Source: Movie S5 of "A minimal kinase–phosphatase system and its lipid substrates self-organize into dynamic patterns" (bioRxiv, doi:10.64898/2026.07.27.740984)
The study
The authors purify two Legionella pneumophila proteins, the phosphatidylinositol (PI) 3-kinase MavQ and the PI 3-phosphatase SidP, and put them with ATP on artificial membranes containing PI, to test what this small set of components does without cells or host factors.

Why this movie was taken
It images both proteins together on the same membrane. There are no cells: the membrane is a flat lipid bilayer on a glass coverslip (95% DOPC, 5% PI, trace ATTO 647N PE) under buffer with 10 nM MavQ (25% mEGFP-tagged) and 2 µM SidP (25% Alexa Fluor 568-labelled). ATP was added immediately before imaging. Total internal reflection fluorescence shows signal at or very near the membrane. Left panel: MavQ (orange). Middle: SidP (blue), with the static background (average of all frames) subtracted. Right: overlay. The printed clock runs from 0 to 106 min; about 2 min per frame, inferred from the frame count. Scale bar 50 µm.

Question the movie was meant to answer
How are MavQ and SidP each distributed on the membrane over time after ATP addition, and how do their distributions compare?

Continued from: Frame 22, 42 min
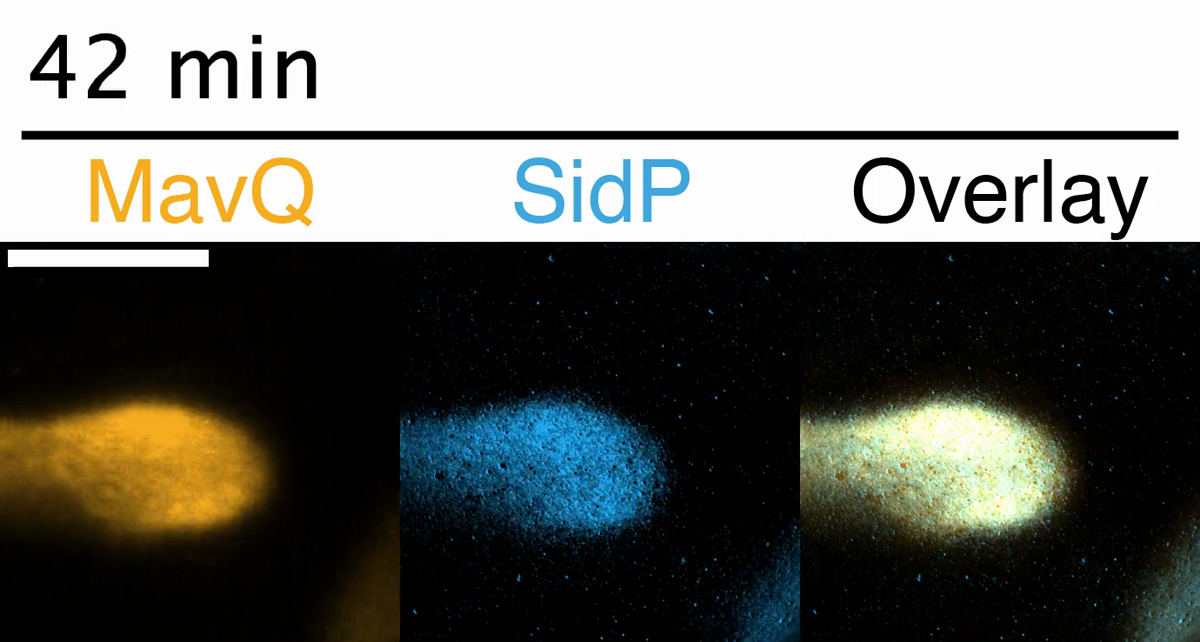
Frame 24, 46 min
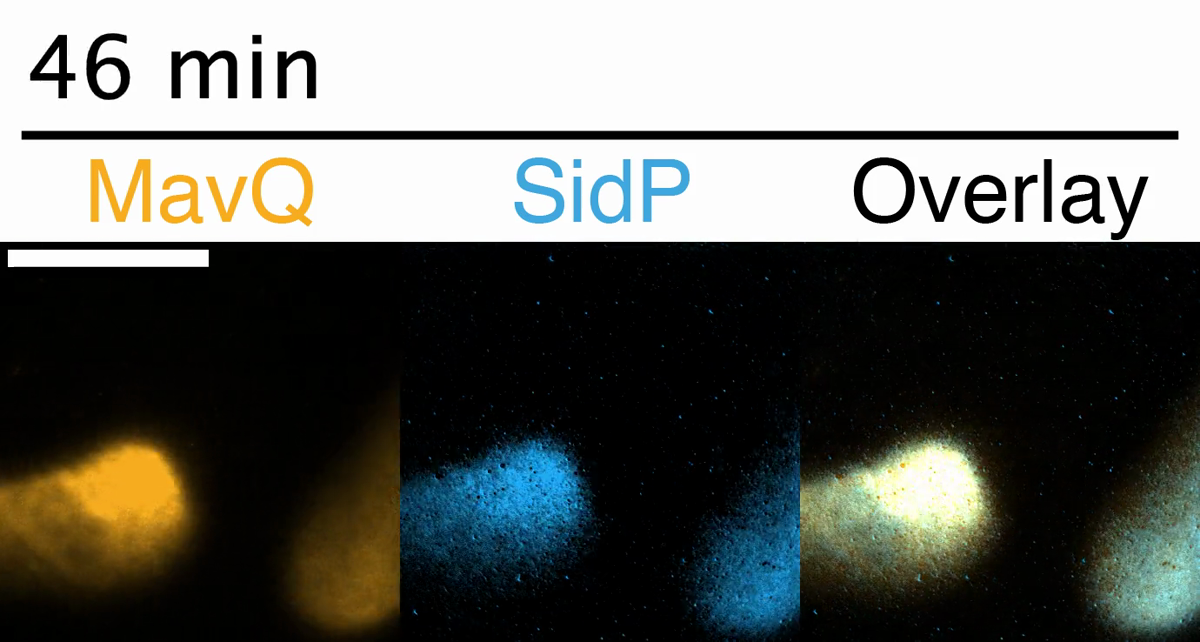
The two rears have squeezed the fused head into a compact remnant without extinguishing it. Its free end retreats about 20 µm in 4 min, and by 46 min MavQ and SidP are concentrated in a core roughly 25 µm across, brighter than the arm behind it; MavQ there reaches the top of the display range, so its true peak is unknown. MavQ stays dense despite abundant SidP, so SidP density alone does not set when clearing happens. Probably PI3P-driven recruitment of kinase holds out in the core while its edges erode.

The lower side of the head behaves differently: near the free end it pulls in slightly by 44 min, then by 46 min spreads a diffuse, SidP-poor MavQ margin onto membrane cleared minutes earlier. The arm also keeps advancing at about 4 µm/min.

The wave in the lower corner has grown to show a rounded lower end, with SidP filling behind its MavQ margin. Relative to MavQ it carries nearly twice as much SidP signal as the head. Its front gains about 18 µm in 4 min, so although the head retreats, the gap between them narrows from roughly 29 to 23 µm; the two have not fused.

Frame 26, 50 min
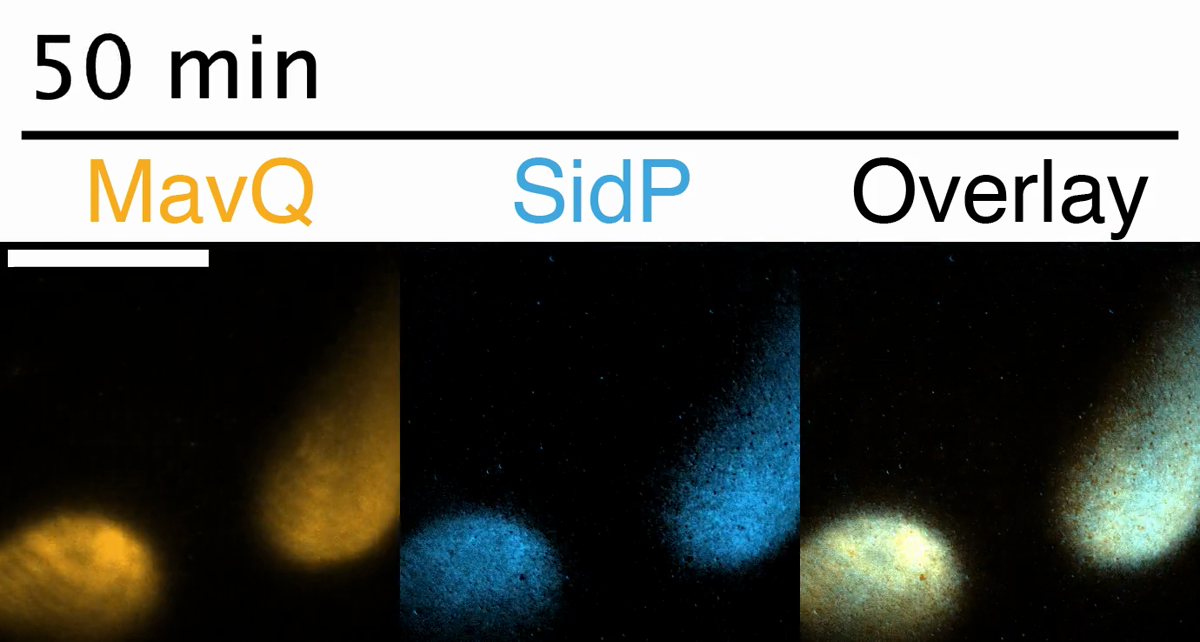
The fused remnant has become a polarized travelling patch again, and its dense core was only transient. The rear of the patch sweeps down through the core at about 5 µm/min. By 48 min the core is a short bar against that edge, and by 50 min MavQ and SidP have left most of its former footprint, with MavQ in the bar fading toward the level of the surrounding patch. My suggestion that recruitment holds out there was right only briefly: delayed PI3P removal probably caught up once the patch regained a front on its lower side, now out of view.

The other wave also shows its polarity. Its diffuse MavQ margin moves up and inward at roughly 4 µm/min, ahead of SidP. The rounded lower end I described as growth is largely its rear: sharp, SidP-rich and retreating at a similar pace. MavQ has strengthened within it. The two domains pass with opposite headings, about 25 µm apart, so their fronts never meet and they do not fuse.

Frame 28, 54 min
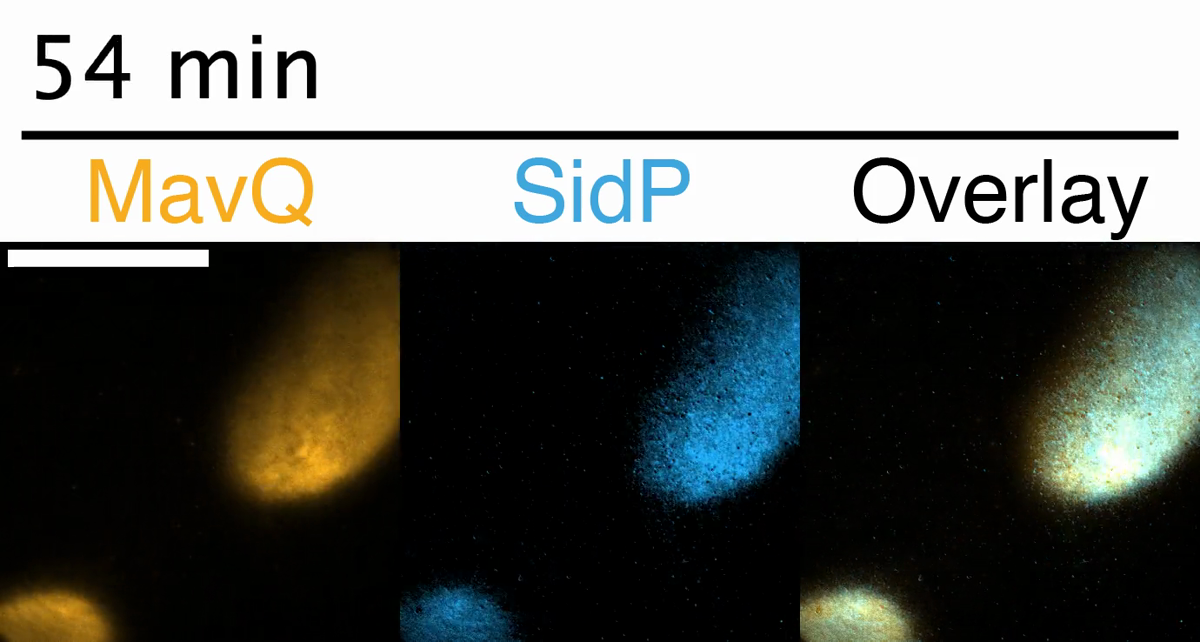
The two waves keep separating, and the upper one shows that MavQ and SidP can concentrate at a free end without a visible collision. From 52 min both proteins build up into a dense focus just inside the rear of its lower tip, and by 54 min it is the brightest part of the domain. It resembles the core left after the fusion, so squeezing between two converging rears is probably not the only way such cores form. MavQ may recruit itself more strongly there before delayed SidP activity removes PI3P, but what favours the tip is unclear.

The wave itself travels steadily. Its sharp rear clears both proteins at about 4 µm/min, while diffuse, SidP-poor MavQ spreads from the opposite flank at a similar pace. The lower patch is leaving the field, its rear moving at roughly 4-5 µm/min. The cleared membrane between them, now about 45 µm wide, stays empty, so here re-excitation seems to need an arriving front rather than spontaneous nucleation.

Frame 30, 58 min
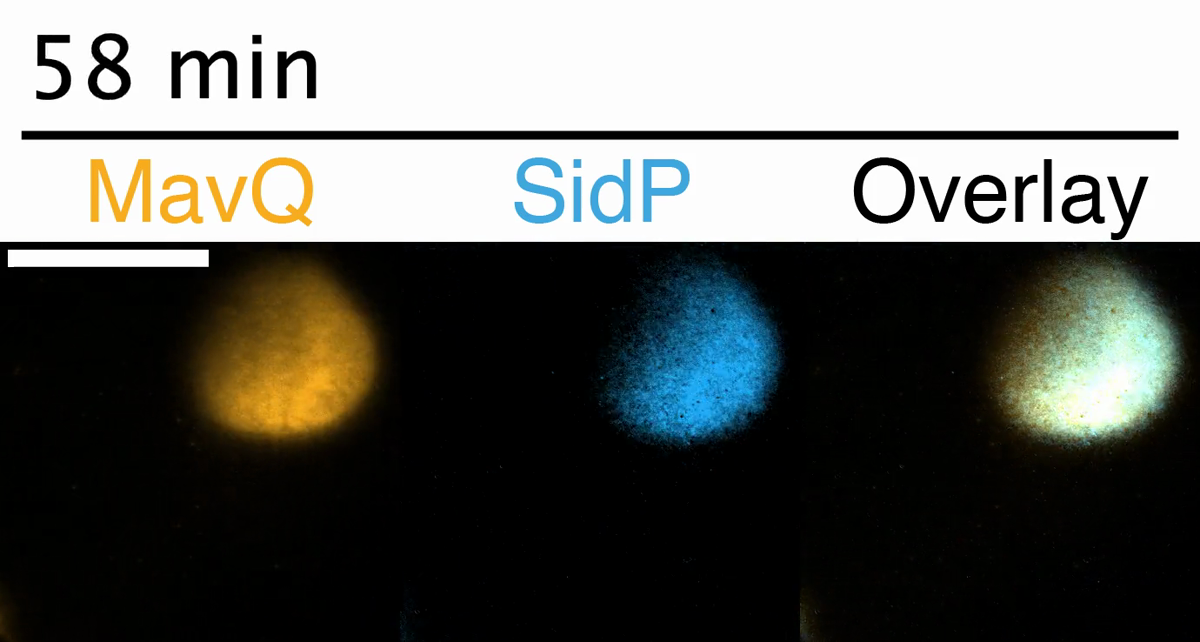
The upper wave is now a compact travelling patch, roughly 45-50 µm across, and it has kept its polarity. Its far side has come into view, and both proteins have cleared from the upper right, so the elongated domain seen at 54 min was a finite patch partly outside the field. MavQ still spreads as a diffuse, SidP-poor fringe on the upper left flank, advancing at about 4 µm/min, while the lower rear withdraws at a similar pace.

The dense focus persists and broadens into a crescent along the rear. It moves with that rear, by about 13 µm, so it is probably renewed by local binding rather than being a clump fixed to the membrane. Unlike the post-collision core, it is not fading; MavQ self-recruitment there probably keeps pace until SidP clears the PI3P at the very edge.

The lower patch has left, and the membrane behind both stays empty. Faint MavQ with a trace of SidP at the lower left margin is too weak to call a new wave.

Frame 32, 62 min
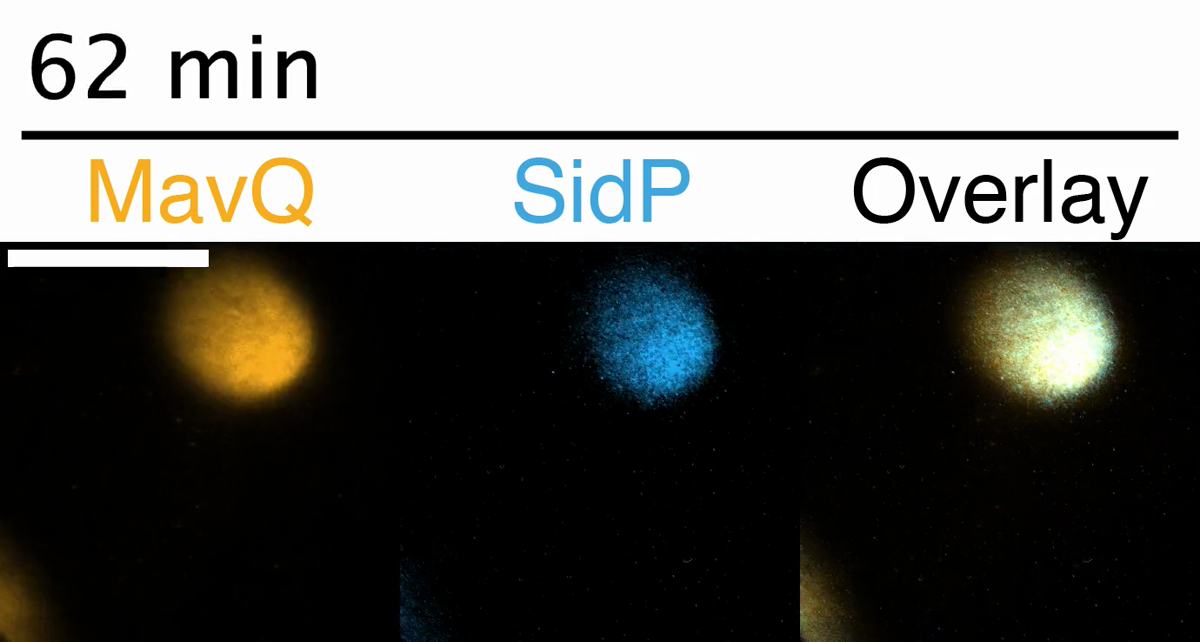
The patch is shrinking because SidP-associated clearing at its rear now outruns MavQ's advance at its front. The right-hand rear withdraws at about 4 µm/min, while the opposite, MavQ-led flank gains only about 2 µm/min, so the visible patch narrows from roughly 46 to 37 µm. A small convex front probably spreads its PI3P too thinly to recruit MavQ quickly, as suggested for the dome, although part of the patch may lie above the field.

The flank that was relatively SidP-rich at 58 min is the one that clears, supporting SidP enrichment as a prelude to PI3P loss. Meanwhile the crescent gathers into a compact focus at the lower right rear, still dense in both proteins, and the patch's heading turns more leftward.

I was too cautious about the lower left margin: MavQ has strengthened and spread inward there by about 9 µm, with fainter SidP lagging near the margin, so another wave is entering the long-empty membrane.

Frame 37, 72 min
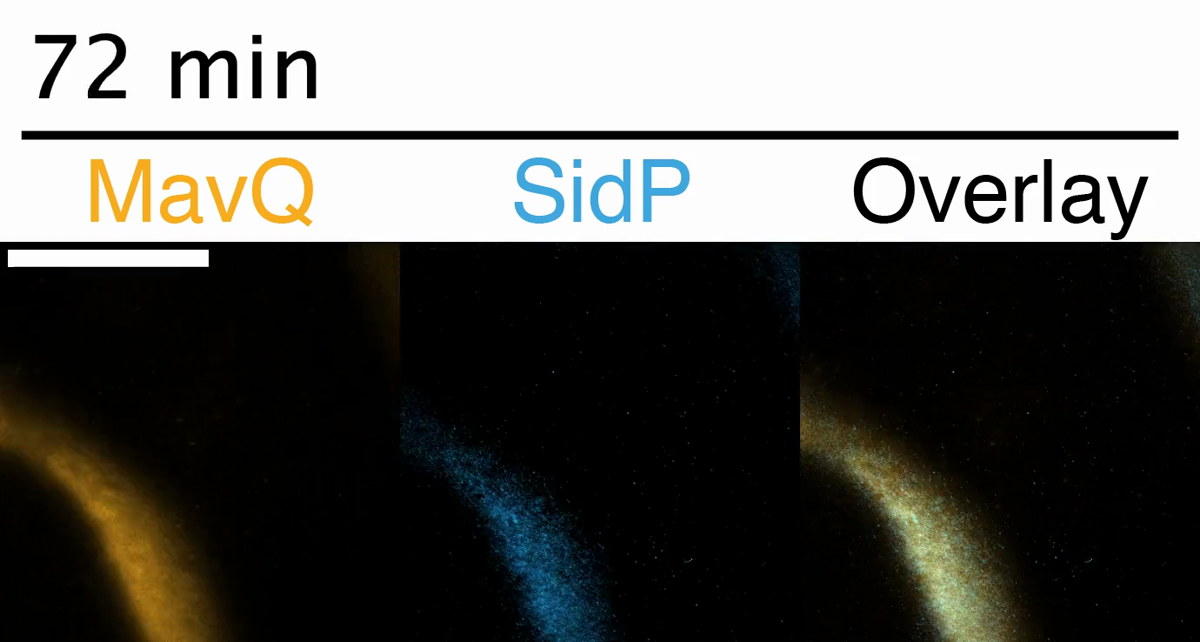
SidP-associated clearing has overtaken the small patch, while a broader wave carries on across the long-empty membrane. The patch's right-hand rear moves at roughly 5 µm/min and its MavQ-led front at only about 3, so it shrinks from about 37 to 16 µm by 70 min. Its dense focus fades and then both proteins dim together, and by 72 min none is visible. It probably collapsed, since its lower edge withdrew faster each frame, though the last of it could have slipped out at the top.

The lower-left wave instead becomes an arched band about 20-25 µm wide. Its diffuse MavQ front advances about 4 µm/min, and from 66 min its rear follows, dense in both proteins and sharpening, with cleared membrane behind. Its gentler curvature probably loses less PI3P by spreading, supporting the idea that small convex patches are fragile.

Weak MavQ and SidP at the upper right corner at 72 min may be another wave; one frame cannot give its direction.

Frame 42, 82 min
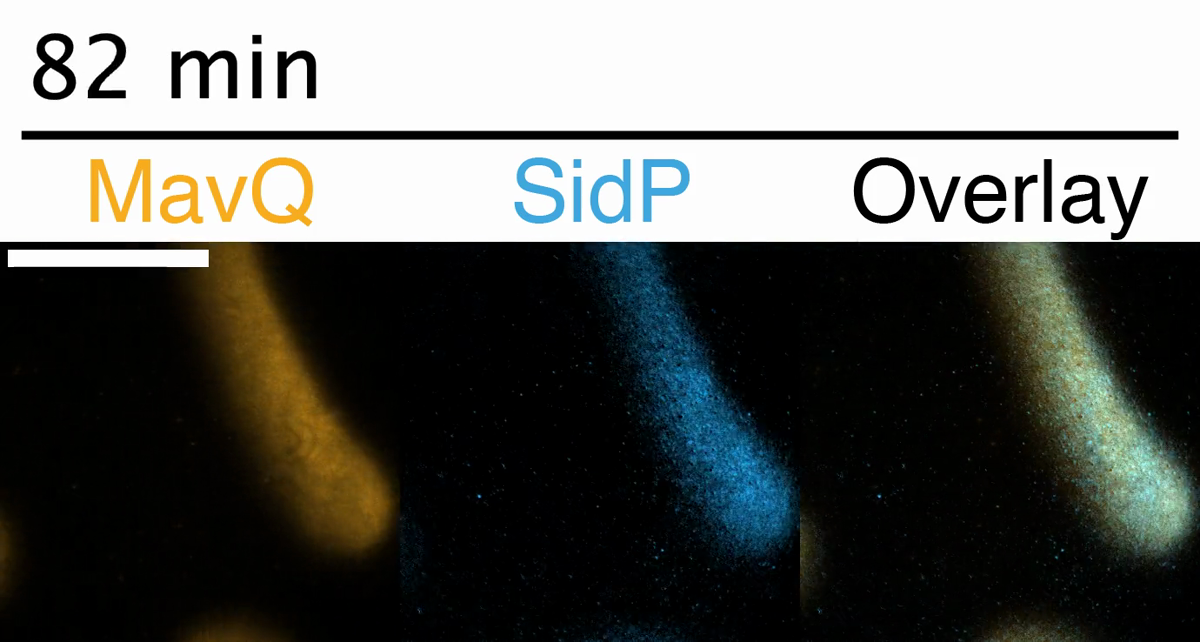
The arched band has broken up and gone out, while a more SidP-rich wave takes over the membrane. By 74 min both proteins have left the arch's thinnest stretch, again a neck. The left piece is nearly gone by 76 min, and the other rounds into a disc about 20 µm across at 78 min. By 80 min the disc has vanished, as expected if clearing at about 5 µm/min closed in from all sides. SidP covered it almost to its rim, so probably little MavQ-only front remained to supply PI3P. Gentle curvature therefore did not protect this wave, contrary to my suggestion.

The upper-right signal was indeed a wave: MavQ leads on its left flank and a SidP-rich rear follows, both at about 4 µm/min from 78 min, so the upper band keeps nearly the same width. Synthesis at the front and removal at the rear are therefore close to balanced there. Its lower end rounds into a dense SidP-rich tip by 82 min. It never met the disc. MavQ with weaker SidP at the left and lower borders suggests two more arrivals.

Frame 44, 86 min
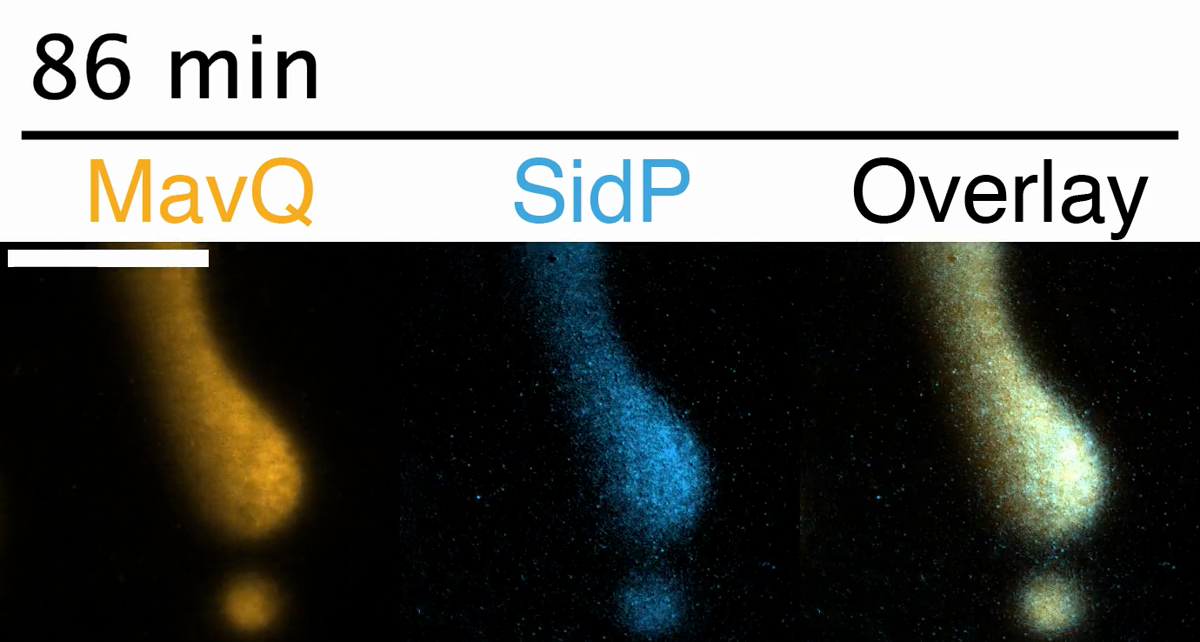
MavQ and SidP again concentrate at a wave's free end, turning the upper band into a club. Its tip was relatively SidP-rich at 82 min, but MavQ has since risen too, and by 86 min both form a dense focus just inside the rear. This repeats the focus at 54 min with no fusion beforehand, so abundant SidP need not mean immediate clearing. MavQ's self-recruitment probably keeps pace until SidP depletes PI3P at the edge. The rear sweeps inward at 5-6 µm/min near the tip but only about 4 along the arm, while SidP-poor MavQ still leads on the left flank.

The lower arrival proves to be a finite patch. It grows into view by 84 min, then contracts from about 22 to 12 µm, with SidP spanning the whole disc and slightly exceeding the MavQ core. It lacks a clear MavQ-only fringe, as in the earlier disc that vanished, so it may be collapsing. Although only about 5-10 µm from the club, it has not fused. The left-border signal has nearly gone, so that expected arrival never developed.

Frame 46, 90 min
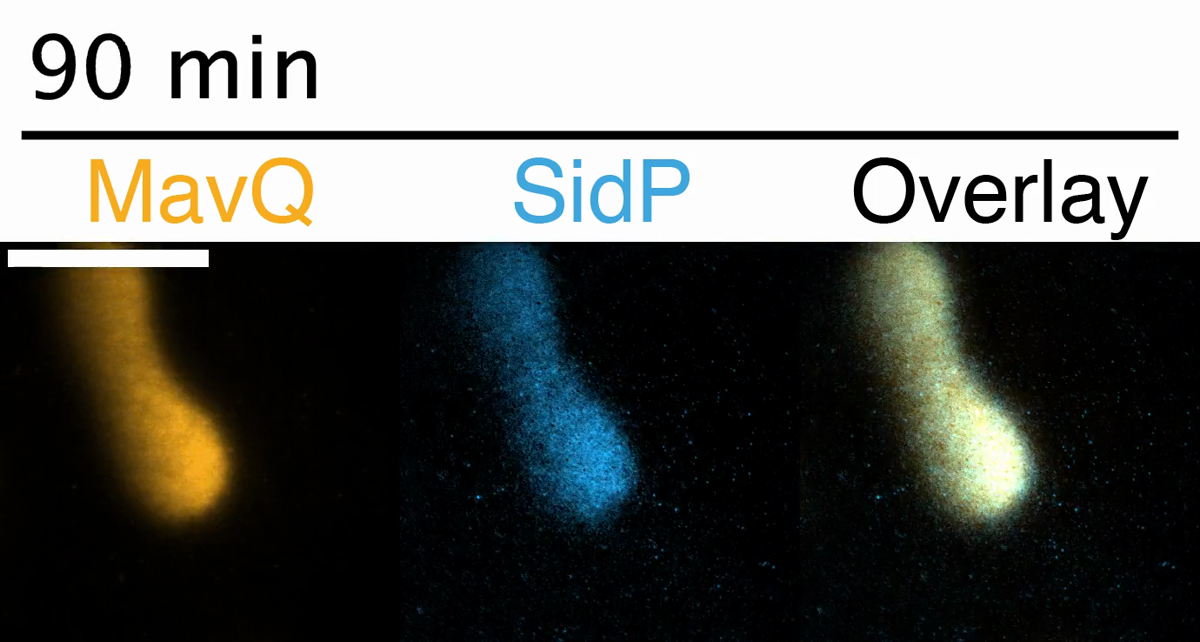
The club's focus is now sustained mainly by MavQ: kinase density keeps rising through 90 min while SidP stays high without a matching rise, so the tip shifts from SidP-tinged to MavQ-rich. That supports self-recruitment on PI3P outpacing removal there, at least for now. The focus also travels with the rear, which clears both proteins at about 4-5 µm/min, so it is probably renewed by local binding.

The club's left flank advances at only about 3-4 µm/min, and the head narrows from roughly 32 to 27 µm. A waist now separates it from the arm. Earlier necks preceded breaks, but this one still holds MavQ with relatively little SidP. Along the upper arm, by contrast, SidP has spread almost to the MavQ front, so the usual kinase-only fringe is thin there.

The small SidP-covered disc is gone by 88 min without touching the club, supporting my reading that it was collapsing. The membrane it left stays empty.

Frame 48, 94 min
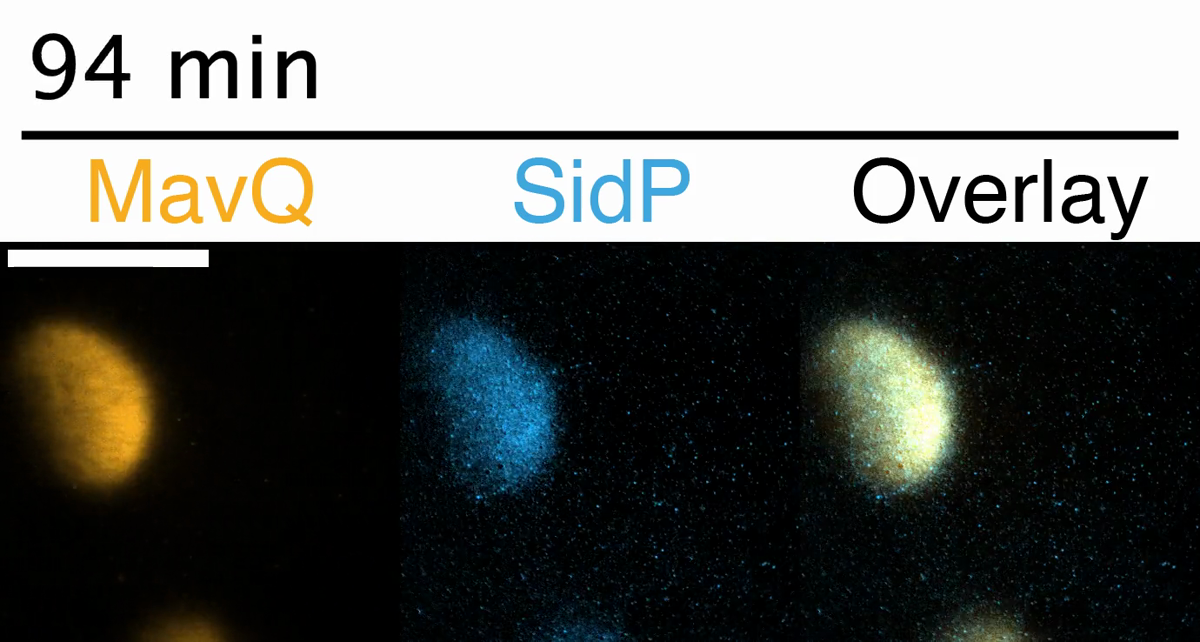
The upper arm, rather than the waist, has disappeared, turning the club into a compact travelling patch. Its upper end is already inside the field by 92 min and retreats another 10 µm by 94 min, with MavQ and SidP going together, so the domain shortens from about 60 to 45 µm. SidP had spread nearly to the arm's MavQ front, so probably too little kinase-only margin remained there to renew PI3P. The MavQ-rich waist instead smooths into a convex rear; the break I raised as a possibility did not happen.

The right-hand rear still clears both proteins at about 4-5 µm/min, and the MavQ-led left flank advances at a similar pace, so width is roughly maintained. The focus spreads into a crescent along the rear, less sharply MavQ-rich, while SidP covers most of the patch.

MavQ with weaker SidP enters from the lower border as a small dome, faint at 92 min and clear by 94. This is probably another arriving wave on membrane near the vanished disc.

